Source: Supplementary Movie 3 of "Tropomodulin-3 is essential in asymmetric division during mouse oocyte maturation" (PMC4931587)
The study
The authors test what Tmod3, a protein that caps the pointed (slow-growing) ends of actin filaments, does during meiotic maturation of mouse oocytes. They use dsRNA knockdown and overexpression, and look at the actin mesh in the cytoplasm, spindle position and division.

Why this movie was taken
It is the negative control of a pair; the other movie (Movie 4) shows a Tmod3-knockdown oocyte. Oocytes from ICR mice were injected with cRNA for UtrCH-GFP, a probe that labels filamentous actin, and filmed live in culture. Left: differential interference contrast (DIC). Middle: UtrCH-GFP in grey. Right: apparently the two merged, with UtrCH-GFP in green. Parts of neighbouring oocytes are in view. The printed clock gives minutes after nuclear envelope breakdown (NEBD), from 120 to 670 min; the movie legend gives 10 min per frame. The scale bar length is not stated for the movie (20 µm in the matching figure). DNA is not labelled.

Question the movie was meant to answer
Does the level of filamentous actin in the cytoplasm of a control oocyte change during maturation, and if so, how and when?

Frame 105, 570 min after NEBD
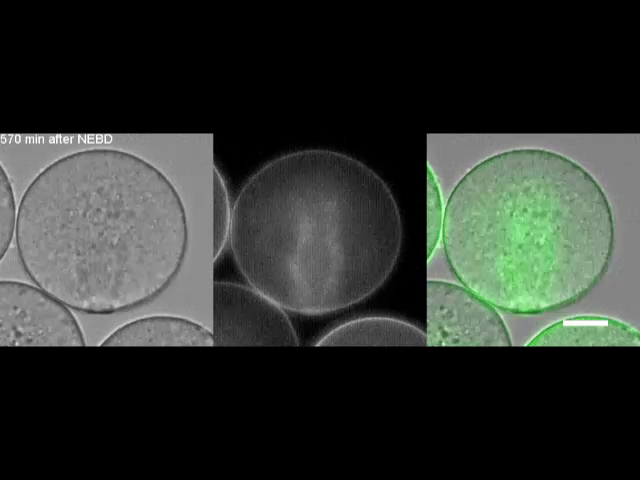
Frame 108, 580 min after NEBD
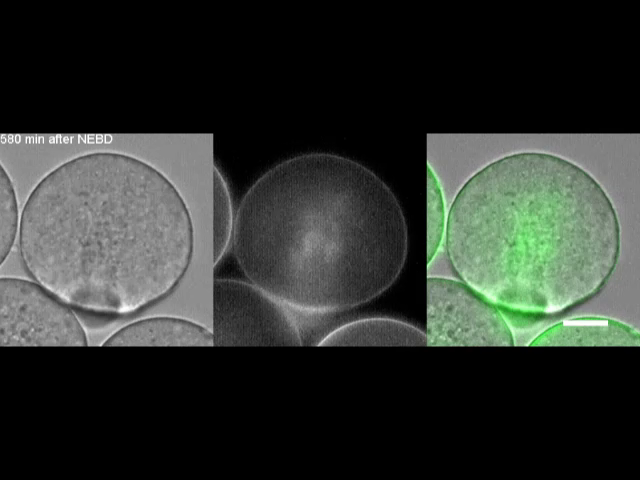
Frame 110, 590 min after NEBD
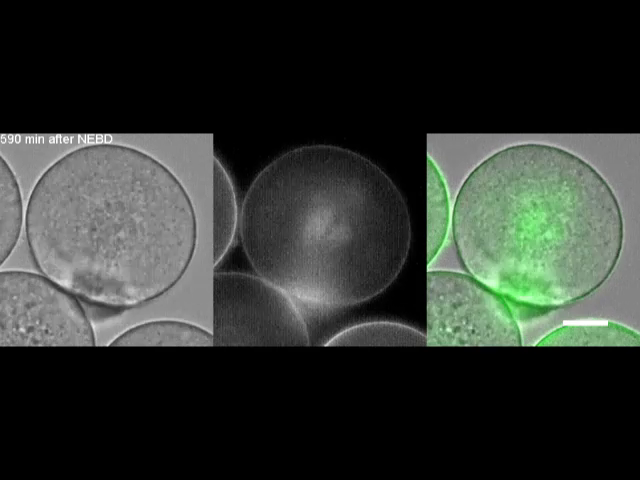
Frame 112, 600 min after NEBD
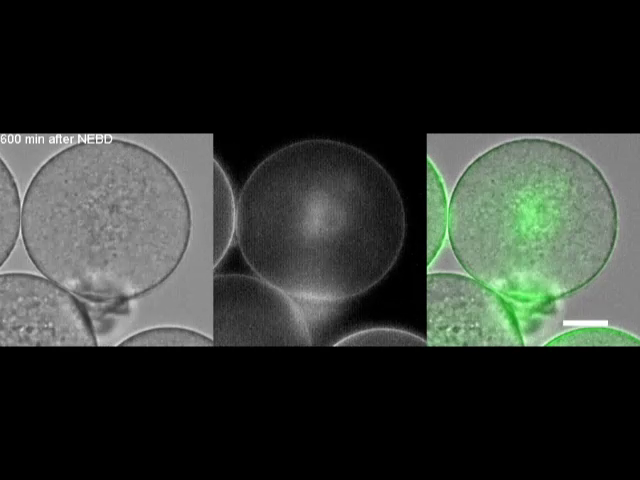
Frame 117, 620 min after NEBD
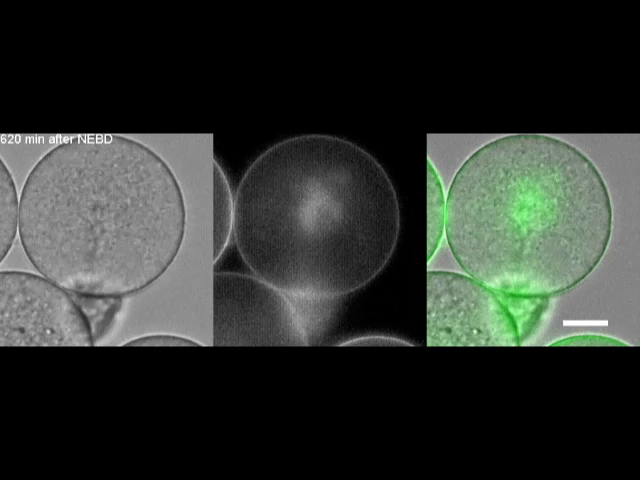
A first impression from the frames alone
Cytoplasmic F-actin signal steps up at anaphase just as the free cortical rim loses signal. Frames: in one 10-min step to 570 min, UtrCH-GFP rises through the cytoplasm while the free rim dims visibly. The cortex at the end of the barrel thickens, and neighbouring rims do not change. The rim recovers only partly by 670 min. Established: a formin-dependent cytoplasmic F-actin burst at anaphase onset is described in mouse oocytes (PMC6168559). Inference: the opposite change at the rim may mean that monomer or probe moves from cortex to cytoplasm, or that the cortex is softened apart from the division site. Competition between the two actin pools is not explained by the background. A tilt or focal shift as the polar body forms could exaggerate the rim loss.

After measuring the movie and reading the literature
Egg's actin rim dims as it divides
In the one dividing mouse egg cell filmed (1 of 1), the actin signal around most of the cell edge fell by about a quarter in a single 10-minute step as division began, while the signal in the cell's middle rose by about a tenth; within about an hour the edge had regained its usual contrast with its surroundings, though it stayed dimmer overall.

One limit comes first: this is 1 of 1 dividing oocyte, with no membrane marker, second probe, DNA label or z-stack. The dimming is seen; its cause is untested.

As this control oocyte divides, the actin rim dims abruptly. After removing repeated frames, I traced the free arc of the rim through 56 time points. Between 560 and 570 min its peak falls 23% (70.9 to 54.9) and its integral 28%, reaching a minimum at 590 min. Ordinary steps vary by 2-3%, so this exceeds 10 SD. The loss is nearly equal over about 180 degrees, while the cortex at the barrel's end brightens. The core rises 11%, but the layer just beneath the rim falls slightly: the cytoplasmic rise is central.

Optics do not easily explain it. Neighbouring rims stay level. The radius is steady and the edge sharper, whereas blur broadens it. In a toy widefield sphere, defocus widens the edge, and flattening in depth dims rim and cytoplasm together, leaving their ratio unchanged; a thinner shell lowers the ratio, as observed, although the cytoplasm match is imperfect. The knockdown oocyte, which does not divide, shows no such fall. One neighbour's cytoplasm patch did rise at 570 min, unexplained.

Two results change the first reading. The rim was already declining from about 500 min. And the rim-to-cytoplasm ratio goes 1.92, 1.51, 2.01: a transient, rim-specific loss, then a general peripheral dimming that may be probe moving to the core and polar region.

Competition between actin pools is only partly supported. Rim loss and core gain are of similar order, but the rim keeps falling after the core stops rising, and contrast recovers while the core stays bright. Cell-cycle weakening of the metaphase cortex fits at least as well. Both are inference, as is anaphase itself, suggested by flattening at 570 and protrusion at 580 min.

The source paper prints this oocyte in Fig. 3A, rim dimmer at 11 h than at 9 h, without comment; Fig. 3C excludes the cortex, and Supplementary Fig. 3 is static. The nearest paper, PMC6168559, already reports the cytoplasmic burst and thick protrusion cortex; HeLa cells lose polar cortical actin in anaphase with opposite geometry (PMC8490981). What remains new is the fall at the free cortex, which I did not find measured, though figures and closed papers were out of reach.

Verdict: a sound observation in one cell; its cytoplasmic half is known, its cortical half a plausible new case. Anaphase-aligned z-stacks with a membrane marker and unbound GFP would settle it.

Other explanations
1. Competition for actin monomer between cytoplasm and cortex (about 25% as main cause; untested). For: opposite signs in one step; crude spherical budget, rim loss 4.9M against cytoplasmic gain 9.7M units, same order but unequal. Against: rim decline starts by 500-560; rim falls on to 590 while the core does not rise further (97.0>94.6); rim contrast recovers while the core stays at 87-88.
2. Probe redistribution into core and polar region (about 20% for the step; the likelier reading of the lasting loss). For: after 600 min rim and peripheral cytoplasm are both low with a normal ratio. Against for the step: adjacent cytoplasm falls about 7%, rim peak 23%. Needs an unbound GFP control.
3. Focus, tilt or z-shape change (about 8%). For: the cell moves and changes shape, single plane. Against: radius, sharper edge, blur control, neighbours, and toy optics. A mixture of effects or an unmodelled tilt is not excluded.
4. Cortical flow to the pole: the pole gains, but the loss is simultaneous over about 180 degrees at 10-min sampling. Not excluded.
5. Bleaching, gain or compression (<3%): neighbours, knockdown movie and core rise argue against.
6. Membrane stretching or microvillus unfolding: untested without a membrane marker; 23-28% seems large for the visible shape change (inference).

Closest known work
NEAREST, opened: PMC6168559. Same: mouse MI oocytes, live UtrCH, slow then steep formin-dependent cytoplasmic rise (about 47% from 30 min before to 10 min after anaphase onset) and thicker cortex in the protrusion. So the cytoplasmic and polar parts here are known. Left as new: the fall at the free cortex, not mentioned in the passages I read; its figures and supplement could not be viewed.
Also opened: PMC7341875, same cytoplasmic rise; non-polar cortex measured only 5 min before anaphase. PMC9993042, cap rises after anaphase; losing the cap raises overall cortical actin, attributed to released monomer, so redistribution between actin pools has been proposed; its cortex:cytoplasm ratios are not absolute. PMC8490981, HeLa anaphase: modest loss of cortical actin at poles near chromatin; a similar kind of event, opposite geometry. PMC8448345, anaphase II, fixed and normalised: cortical F-actin falls with distance from DNA. PMC7125192, MI cortical thickening and tension drop. PMC6586355, actin networks compete for a shared pool in vitro. Not opened: PMC5636809 (search only), starfish surface contraction waves.

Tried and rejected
Bleaching or gain change: rejected, neighbours steady. Defocus: rejected as main cause by blur control and toy widefield optics. Flattening in depth: can lower the rim peak as much as seen (x0.70-0.75) but not the ratio. Saturation: none in the frames tested. Repeated frames removed. Simple see-saw between pools: weakened by timing and recovery of contrast. Unresolved: lower-left neighbour cytoplasm rise at 570; circle fit less exact at 580-590, when the cell is not round (a check picture). Nine searches found no direct report of free-rim loss.

